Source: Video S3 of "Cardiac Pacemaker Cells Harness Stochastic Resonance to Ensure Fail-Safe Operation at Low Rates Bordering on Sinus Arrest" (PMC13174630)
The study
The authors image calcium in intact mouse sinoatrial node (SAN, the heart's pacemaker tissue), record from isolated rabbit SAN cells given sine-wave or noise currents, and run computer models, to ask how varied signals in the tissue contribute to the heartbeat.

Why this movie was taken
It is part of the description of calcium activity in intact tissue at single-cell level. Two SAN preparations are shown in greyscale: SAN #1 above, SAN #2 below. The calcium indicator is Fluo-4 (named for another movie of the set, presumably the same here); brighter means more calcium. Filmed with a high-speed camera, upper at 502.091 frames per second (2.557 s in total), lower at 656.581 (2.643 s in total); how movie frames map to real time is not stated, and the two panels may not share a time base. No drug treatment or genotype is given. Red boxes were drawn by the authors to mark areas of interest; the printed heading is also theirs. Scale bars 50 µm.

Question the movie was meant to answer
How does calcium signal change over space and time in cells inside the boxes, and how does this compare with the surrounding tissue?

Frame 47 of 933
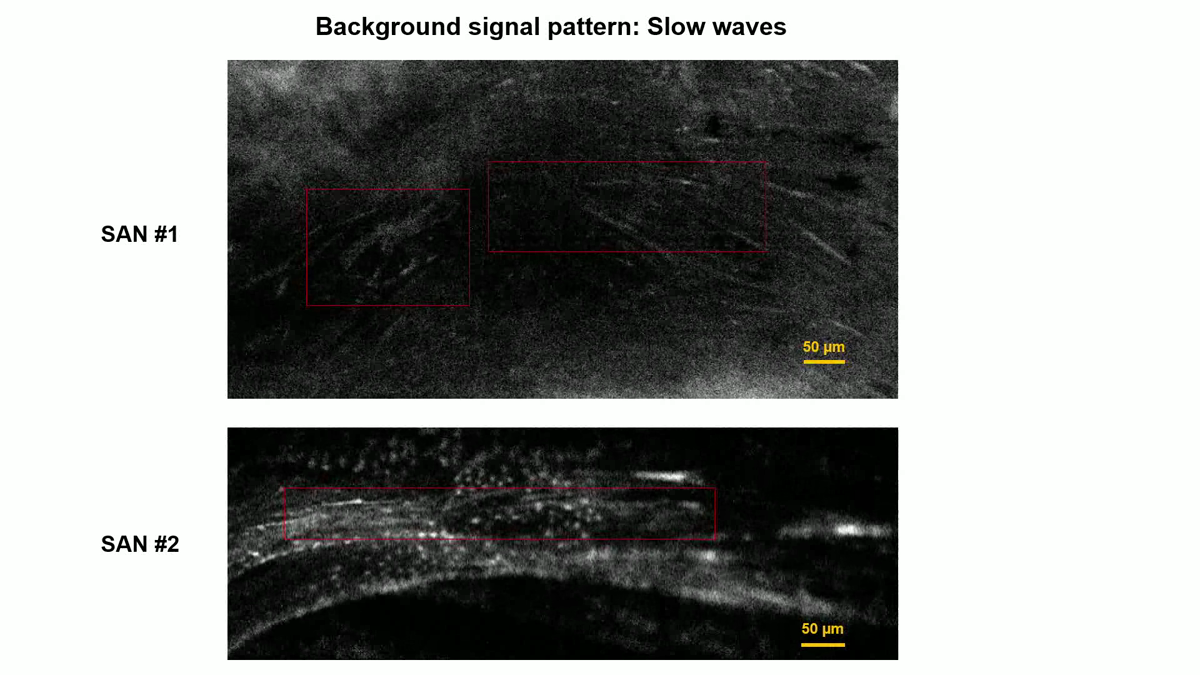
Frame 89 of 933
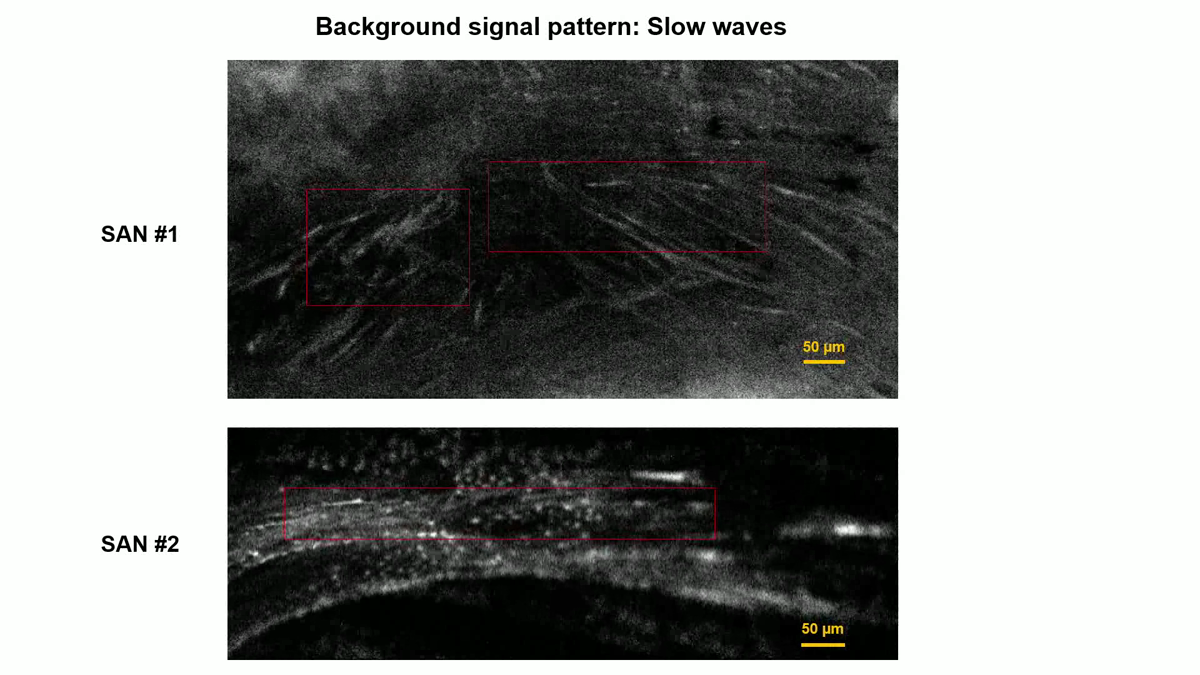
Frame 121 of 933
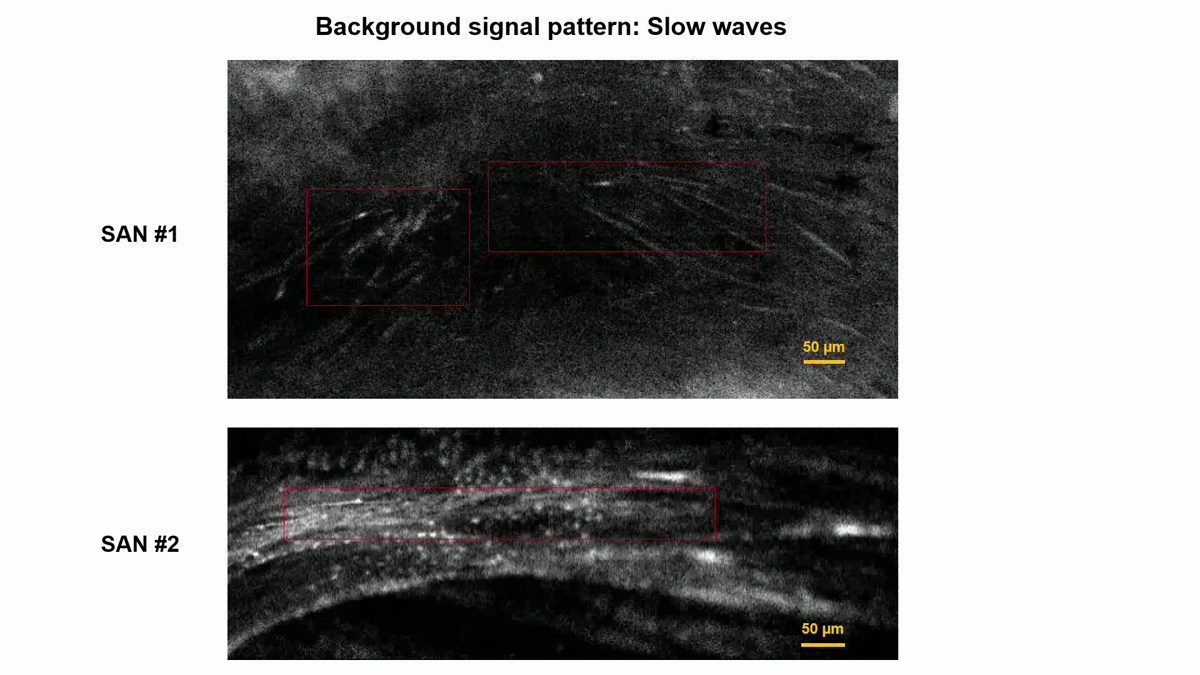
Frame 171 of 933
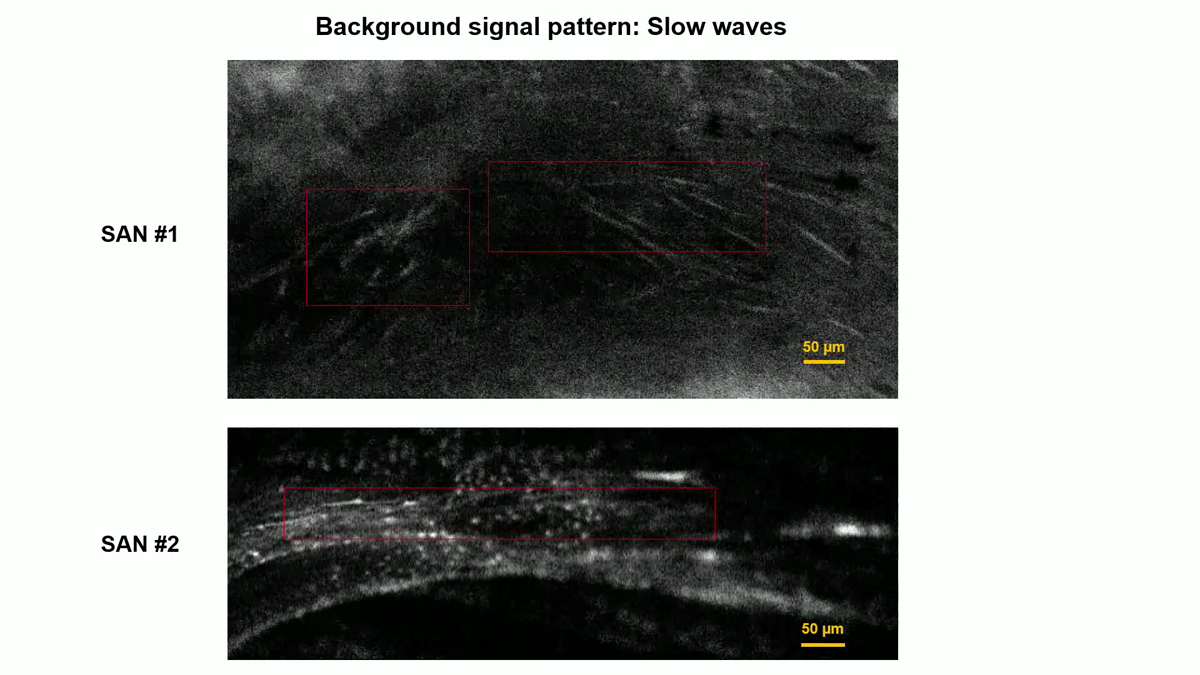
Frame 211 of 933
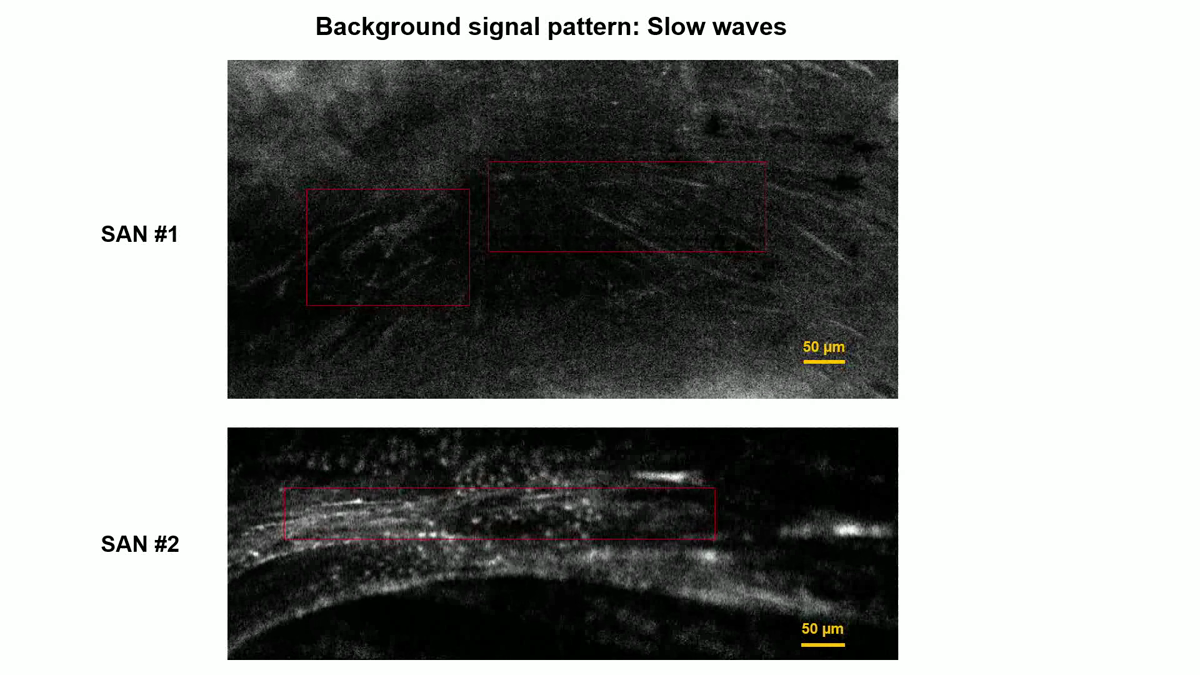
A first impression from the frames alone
Slow calcium waves pass through several shared beats without being stopped or reset. Seen: fronts in single cells keep a straight course at about 0.5-0.8 µm per frame while the tissue fires two to five times (oblique cell 35-110, left-edge cell 185-285, long cell 301-439, SAN #2 far-end front 770-870). Established: calcium-induced release that empties the store and makes ryanodine receptors refractory should stop a wave. Inference: these cells may release little of their store per beat, may not fire, or may have a wave-competent store separate from the one the action potential triggers. Out-of-focus glow from other layers could imitate a beat in them.

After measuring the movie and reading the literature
Slow calcium waves cross heartbeats without a stop
In mouse pacemaker tissue, slow calcium waves ran along single cells through one to four heartbeats with no average pause as long as 20 thousandths of a second, and most of these cells showed little calcium response of their own to the beat.

What could not be tested comes first: there is no voltage, no store signal and no optical sectioning, so whether a cell fires is inferred. The prediction that beats stop waves in beat-responsive cells was not met, on only six crossings.

Slow calcium waves travel along single cells of the mouse sinoatrial node while the tissue beats about ten times a second. In 45 hand-marked tracks the fronts run through one to four beats at a median of 166 µm/s. In 46 scorable crossings from 33 waves on 14 cell paths, the front shifts by +0.07 ± 0.16 µm at a beat, or +0.04 ± 0.24 averaged by path. Artificial pauses of 20 ms would have shown clearly; 10 ms is borderline by path. SAN #2 alone is too sparse, and 8 of 46 single steps fall below -1 µm. Automatic detection finds 63 of 64 travelling events in SAN #1 and 22 of 26 in SAN #2 outlasting a beat, though it favours long events. S2 also has long-lasting waves, 24 of 25 beyond two beats. The observation stands as an average, not for each crossing.

The reader asked why release during the beat does not halt the wave. Most of these cells seem to release little with the beat: at 28 of 33 locations in SAN #1 and 11 of 14 in SAN #2, the beat change above the cell's surroundings is under a fifth of the wave. Wave and beat maps differ in SAN #1 and S2. Yet 14 of 16 events with larger beat excess also outlast a beat, so shallow release in responsive cells, or overlapping cells, is not excluded. Waves that meet vanish, so refractoriness is at work among waves.

The source paper names these waves as background noise, and Figures 1C and S1 show residual events lasting across beats, without a reset test in what I read. Fenske and colleagues (PMC7641277) had described waves in non-firing cells of intact mouse node, unrelated to neighbouring transients. Bychkov 2020 could not be opened. What is added is a numerical bound on delay: a new case of a known kind.

One lead remains. Wave starts cluster early in the beat cycle in SAN #1 and S2; SAN #2 does not reach significance. Dimming at the upstroke fakes part of it. Raw data from an immobilised preparation with voltage imaging would decide both questions.

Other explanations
1. Cells that do respond to the beat but release too little to empty the store: about 25%; favoured by the oblique cell (0.26), strand s2 (0.43) and the 16 of 90 events with excess of 20% or more, most of which outlast a beat; overlap of a firing and a wave cell could mimic it. 2. Separate wave and action-potential stores in one cell: untested, about 5%. 3. Non-myocyte cells with their own waves: a form of 'does not fire'; no marker, cannot tell. 4. Movement or display artefact producing the fronts: rejected, since they run steadily along single cells in several directions and collide. 5. Selection of surviving waves: reduced, not removed, by automatic detection, which also favours long events.

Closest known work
PMC7641277 (opened; Fenske 2020): nearest. Intact mouse SAN, Fluo-4, confocal 28 frames/s, 28 °C, blebbistatin. Ca waves run end to end or spread from the centre, trigger no global transient and are 'temporally and spatially unrelated to global Ca2+ transients of neighbouring cells; this indicates that these cells are indeed nonfiring'. Same: waves in cells not joining the beat. Differs: rare in wild type, common with cAMP-insensitive HCN4; no front tracking across beats. Left as new: a numerical bound on the delay per beat at about 10 beats/s, and the unproved start-phase lead. PMC13174630 (opened; source): same waves, no reset test found. PMC9665107 (Bychkov 2020): tried, not available, may already contain this. PMC3836769 (opened): NCX-knockout SAN cells, local releases, no spontaneous waves. PMC8259512 (opened): electrically silent isolated SAN myocytes. PMC10150214 (opened): review of local releases and dormancy.

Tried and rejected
Dark notches at beats read as pauses: largely vanish in motion-tolerant bands. Start-phase tests in checks could split a wave at a notch; redone with bridging and dip controls. End-phase clustering (SAN #1 R=0.25, p=0.08; S2 R=0.42, p=0.09) is not significant and is matched by dips; dropped. Beat-locked brightening of the oblique wave is mostly additive beat light. My first report said some SAN #1 tracks were replays: wrong, none are. A bound of 10 ms on the pause was narrowed to 20 ms after averaging by cell path.

